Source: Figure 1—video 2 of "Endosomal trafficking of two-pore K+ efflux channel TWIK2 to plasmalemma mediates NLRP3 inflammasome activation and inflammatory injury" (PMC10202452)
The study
The authors ask where the two-pore potassium channel TWIK2 sits in mouse macrophages, and how its activity is controlled when cells meet extracellular ATP, a signal of tissue damage. They use confocal and electron microscopy, electrophysiology and inflammasome assays.

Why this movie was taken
It is the ATP-treated member of a pair of live recordings; the companion, video 1, is the control without ATP. RAW 264.7 mouse macrophages were transfected with a TWIK2-GFP plasmid for 48 h. Green is TWIK2-GFP (488 nm excitation, 63x objective, confocal). The grey image beneath is not described in the paper but looks like transmitted light. It is a single panel, a close-up of part of a cell. Recording began once cells were exposed to 5 mM ATP. The printed clock runs from 0 to 168 s. Scale bar 1 µm. Red arrowheads are marks added by the authors.

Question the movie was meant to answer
Does the distribution of TWIK2-GFP in the cell change during exposure to extracellular ATP, and if so, how, where and when?

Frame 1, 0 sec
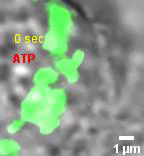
This macrophage is a damage sensor, and the movie asks where it keeps one of its potassium exits. Known from other work: ATP spilled by injured cells opens P2X7, a cation channel that needs near-millimolar ATP, so 5 mM is a strong stimulus. Sodium and calcium enter, and potassium leaves through partner channels including TWIK2. The fall in cell potassium helps trigger assembly of the NLRP3 inflammasome and release of IL-1β. TWIK2 can serve as that exit only if it sits in the plasma membrane; in other cells much of it is held in endolysosomal membranes, where it could be stored and delivered by vesicle traffic.

At the start of ATP exposure, TWIK2-GFP is concentrated in a cluster of compartments roughly 1 to 4 µm across, some with blunt lobes about half a micrometre wide, while the neighbouring grey area has no detectable label. No continuous labelled rim marks a cell surface, so this looks like a mainly internal pool, probably endosomes or lysosomes packed together, although no organelle marker confirms it. Overexpression may enlarge these compartments, and the near-saturated signal hides whether TWIK2 lies in their membranes or lumen. The dark curve beside the uppermost compartment may be the cell edge. This is the baseline for any redistribution.

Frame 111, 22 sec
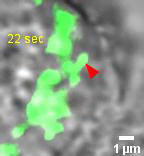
TWIK2 stays in its internal compartments through the first 22 s of ATP, but those compartments are being remodelled. The large lower one, smooth-sided at the start, becomes notched along its flank and its lower end divides into two short lobes. The upper one narrows into a waist above a rounded part, and the body of the small branched compartment thins. These changes build gradually, as expected if membrane is being pulled into tubules or buds, probably by motors on microtubules. Bleaching or a slight focus change could also erode the dim edges.

The lobe the authors mark was present before the arrowhead appeared. It keeps roughly its length and remains attached, so no carrier has separated yet. Its displacement of about 0.3 µm is mostly shared by its neighbours and the unlabelled cytoplasm, so it is not evidence of directed transport. No labelled surface rim has appeared. P2X7 currents typically start within seconds, so any delivery of TWIK2 to the surface would lag behind channel opening.

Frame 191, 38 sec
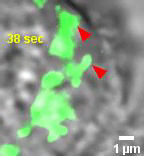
TWIK2 remains in its internal compartments at 38 s of ATP, and their membranes keep changing shape without clearly releasing a carrier. The best example is the branched compartment: the lobe opposite the marked one rounds up on a narrow neck from about 24 to 30 s, then the neck broadens again by 32 s. This looks like a constriction that relaxed rather than completed fission, though tilting through the optical section could mimic it. The rounded upper lobe of the large compartment becomes more sharply set off from its body, while the small bud at the other end lies closer to that body, so not every protrusion is growing outward.

The second arrowhead marks the flank of the uppermost compartment facing the probable cell edge. That compartment shifts about 0.2 µm, but its neighbours move similarly, so directed transport is not shown. A tiny spot at its tip now looks nearly separate; it could be a vesicle or a dim remaining tubule. No labelled surface rim has appeared.

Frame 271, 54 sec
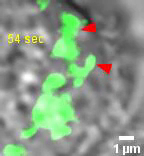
TWIK2-bearing membrane now reaches toward the probable cell edge: the uppermost compartment puts out a thin projection, about half a micrometre long, that appears between 42 and 46 s and persists to 54 s. It ends at or beside the dark curve, and by 54 s its base is dim, so it could be a tubule still attached or a bud close to release. A motor pulling on the membrane would probably produce this shape, but a tubule tilting into focus could look the same. Contact or fusion with the plasma membrane is not shown, and no labelled rim spreads along the edge. The earlier tip spot on the opposite corner fades by about 46 s without a visible destination.

The same compartment's waist narrows. The label joining it to the branched compartment, present since the start, dims at 48 s, thickens at 52 s and dims again at 54 s. In the branched compartment, the unmarked lower lobe thins to a neck around 48–50 s but remains attached, while the marked lobe becomes more distinct as the cleft beside it deepens. Most displacement is shared by the whole field, but the marked lobe's tip gains about 0.2 µm outward relative to the cytoplasm, so this membrane is being extended or pulled slightly toward the edge.

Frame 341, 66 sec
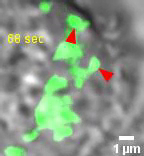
TWIK2-bearing membrane is now being drawn into bulbs on narrow necks at both sites the authors mark, the shape expected before a carrier separates. In the uppermost compartment, the waist dims from about 58–60 s, and by 68 s only a faint strand, partly hidden by the arrowhead, joins the roughly 1.5 µm outer piece to the body. In the branched compartment, the stalk of the marked lobe thins from about 60 s, leaving a rounded head still attached. Tension from motors plus a scission machinery such as dynamin could do this, but tilting out of the optical section could also dim a neck.

The thin projection noted at 54 s was not released: its base fills in and it becomes a broad shoulder of the outer piece, lying against the probable cell edge. No labelled rim spreads there, so fusion is not shown. Meanwhile, the link between the uppermost and branched compartments is strong at 56–60 s and then thins into a dim strand by 62–68 s. That is a third connection weakening, although contact or overlap, rather than a shared tubule, could explain why these compartments looked joined.

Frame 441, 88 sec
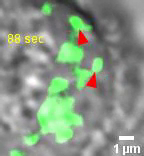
The marked lobe of the branched compartment is now a bulb on a fluctuating neck, but TWIK2-bearing membrane still joins it to its parent. Its stalk is thick at 78 s, narrower at 80 s, thick again at 82 s, thinner at 84 s and stronger at 86 s. At 88 s an oval body about 0.7 by 1 µm sits on a short neck, with the arrowhead covering one side. Opposing pulling and membrane tension could probably make a neck waver like this, but so could small tilts through the optical section, so fission is not shown. The lobe's roughly 0.2 µm displacement over this interval is largely shared by the whole field. Its tip nevertheless lies about 0.5 µm farther outward in the cytoplasm than at the start, a slow extension toward the edge rather than carrier travel.

The uppermost compartment keeps its two parts joined by a faint strand that brightens and dims, so that site is not clearly severed. Its outer piece becomes slimmer, and the shoulder, narrow again from 70 s, still lies beside the probable cell edge. No labelled rim spreads there, so the slimming could be focus or bleaching rather than fusion. The link between the uppermost and branched compartments weakens at 78–82 s, returns at 86 s and dims again at 88 s.

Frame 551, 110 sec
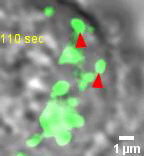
TWIK2 membrane is still being pinched into rounded units, but no carrier is seen leaving for the surface. The marked lobe of the branched compartment stays an oval about 0.7 by 1 µm on its parent. Its neck is weak at 94–98 s, broadens at 100–102 s and weakens again by 104–110 s, so a connection survives. The parent shrinks by 110 s as the arm facing the uppermost compartment fades, through membrane loss, focus or bleaching. The link there strengthens at 100–102 s and then mostly fades, so these compartments may share an intermittent tubule or simply overlap.

The uppermost compartment's outer piece rounds up while its body tapers toward the strand between them, as if under tension. That strand brightens at 94–102 s and dims again, but persists. The shoulder beside the probable cell edge is now a dim, almost separate spot: possibly a small carrier, though fusion is not shown and no labelled rim appears. Constriction also reaches the large compartment, where an unmarked flank lobe becomes a bud from about 96–102 s. The roughly 0.2 µm displacement is again shared.

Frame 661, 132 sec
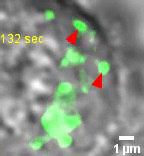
The two marked TWIK2 bodies near the probable cell edge now look isolated, the clearest sign so far of carrier separation. The strand joining the two parts of the uppermost compartment is still visible at 116 s but falls below detection by about 120–124 s and does not return as before, leaving an oval outer piece and a shrunken, three-lobed body. The marked lobe of the branched compartment touches its parent at 116 s, is visibly clear of it by about 120–122 s, and rounds to about 0.9 µm, as a freed vesicle would under membrane tension. A third, unmarked compact body also lies near the edge; it has kept its place relative to the cytoplasm, and its own separation was not seen.

Fission is likely but unproven: the branched parent fades abruptly from 116 to 120 s, leaving a spot and faint streak, while the large compartment's flank bud blurs into haze. Such selective dimming fits membrane leaving the focal plane or dispersing into tubules better than bleaching. The marked bodies move little beyond the shared displacement of about 0.2 µm. The shoulder spot, briefly marked at 126 s, becomes diffuse, but no labelled rim appears, so delivery into the plasma membrane remains unshown.

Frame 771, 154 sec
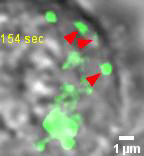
TWIK2 stays concentrated in the two marked bodies and the unmarked third near the probable cell edge, while the pool behind them thins. The rounded body keeps its size and brightness to 154 s and shows no lasting new connection, which strengthens the case for fission there. It also argues against fusion so far, because a vesicle merging with the plasma membrane should lose its compact signal as its TWIK2 spreads. Its roughly 0.2 µm displacement is again shared with nearby cytoplasm. The oval piece becomes slimmer, and faint label briefly spans the gap to its former body at 136–138 s, so its separation is less secure.

The best candidate for delivery is the dim shoulder material the authors mark again at 150 and 154 s: a small spot beside the oval piece from 138 to 144 s is gone by 148 s, then faint patches reappear by 150 s and lie along the edge at 154 s. This could be a small carrier docking or dispersing, but it flickers, overlaps a bright cytoplasmic patch and forms no spreading rim.

Deeper in, the uppermost compartment's body shrinks and the large compartment's upper lobe breaks into dim patches, probably through tubulation or movement out of focus; uniform bleaching would not readily spare the rounded body.

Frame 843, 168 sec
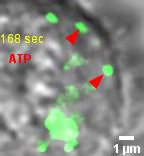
By the end of 168 s in ATP, TWIK2 has been redistributed within the cell, but its arrival in the plasma membrane is still unproven. The two marked bodies remain compact, bright and separate beside the probable cell edge. They lose roughly a quarter of their area, and their shift of about 0.1 µm is shared with the cytoplasm, so they appear stationed there rather than travelling or fusing. The unmarked third body near the edge shows no comparable loss; shrinkage of the other two could be a small change of focus as easily as membrane lost to the surface.

The faint shoulder material, last marked at 158 s, fades between about 160 and 168 s, leaving mostly a pale cytoplasmic patch. Fusion could dilute TWIK2 this way, but so could focal drift, and no labelled rim forms.

Deeper compartments keep thinning, and a streak of label between the branched remnant and the rounded body is clearest only briefly around 160 s. Membrane separation therefore takes about two minutes, probably too slow for the first P2X7 currents but early enough to support later potassium loss, if fusion follows. Attributing it to ATP depends on comparison with untreated cells.

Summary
Known from other work: extracellular ATP opens P2X7, cations enter, and potassium leaves through partners including TWIK2, promoting NLRP3 inflammasome assembly. TWIK2 can conduct potassium out of the cell only from the plasma membrane; ATP raises TWIK2 in plasma-membrane fractions of primed macrophages (PMC9927198).

At 0 s this macrophage holds TWIK2-GFP mainly in a cluster of large, lobed, mutually touching internal compartments, probably endolysosomal, with no labelled surface rim. By 22 s their membranes show notches, lobes and waists. Between 42 and 54 s one extends a projection toward the probable cell edge. By 68 s both marked sites are bulbs on narrow necks, which waver but hold to about 110 s. Both links drop below ready detection between about 116 and 124 s, probably by fission. The resulting bodies stay compact beside the edge to 168 s, while much of the deeper pool fades. The movie does not show them fusing, and it measures neither potassium flow nor inflammasome activity.

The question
Partly. TWIK2-GFP distribution does change: parts of a lobed internal pool become separate bodies near the probable cell edge. The frames at 0, 38, 68 and 110 s show the constriction, and those at 132 and 168 s show the separated bodies. The whole field, including the area outside the cell, drifts about 1.7 µm, which must not be read as transport. Relative to the cytoplasm, the marked lobe's front advances about 0.6–0.7 µm outward, mostly between about 36 and 120 s and mostly before it separates; rotation or a change in cell shape could contribute. Arrival in the plasma membrane is not shown: no labelled rim forms, and the faint edge material fades ambiguously by 168 s.

In the untreated companion movie, compartments of a similar kind keep their outlines for 168 s, labelled area changes by only about 5%, and nothing separates. This supports an ATP effect and argues against bleaching as the whole cause. It is one cell of each kind, however. The untreated cell hardly drifts, whereas near the edge of the ATP cell the unlabelled texture also changes markedly, so altered focus or cell shape cannot be excluded. One optical plane, near-saturated display, no membrane marker and overexpression limit the reading.

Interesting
1. The necks tighten and relax before separating: the marked lobe's stalk wavers at 78–88 s, weakens at 94–98 s and broadens at 100–102 s before it is lost. Fission may need several attempts, or membrane may tilt through focus. Moderate confidence in the fluctuation, low in its cause. Fast volumetric imaging with dynamin and actin markers, then acute inhibition, would test this.

2. The separated bodies stay beside the edge without dispersing. A third, unmarked body, carried fully into view by the field's drift at about 52–60 s, is already compact and keeps its place, with no separation seen. Some may be docked, awaiting a fusion signal, or tethered in cortical actin; the third may predate ATP. Low to moderate confidence. TIRF with a membrane dye and pH-sensitive TWIK2 tagged on its luminal side would detect docking and fusion; calcium chelation would test the trigger.

3. Deeper compartments dim unevenly: by 168 s the uppermost compartment's body retains about a fifth and the branched parent about a tenth of their starting displayed signal, while the large compartment keeps about two thirds and the rounded body stays bright. Uniform bleaching does not readily explain this, although clipping could hide some loss in the brightest structures. Membrane may disperse into fine tubules or leave focus. The dimming is clear, its cause uncertain. Z-stacks with Rab and LAMP1 markers, plus photoactivated TWIK2, would trace where the protein goes.

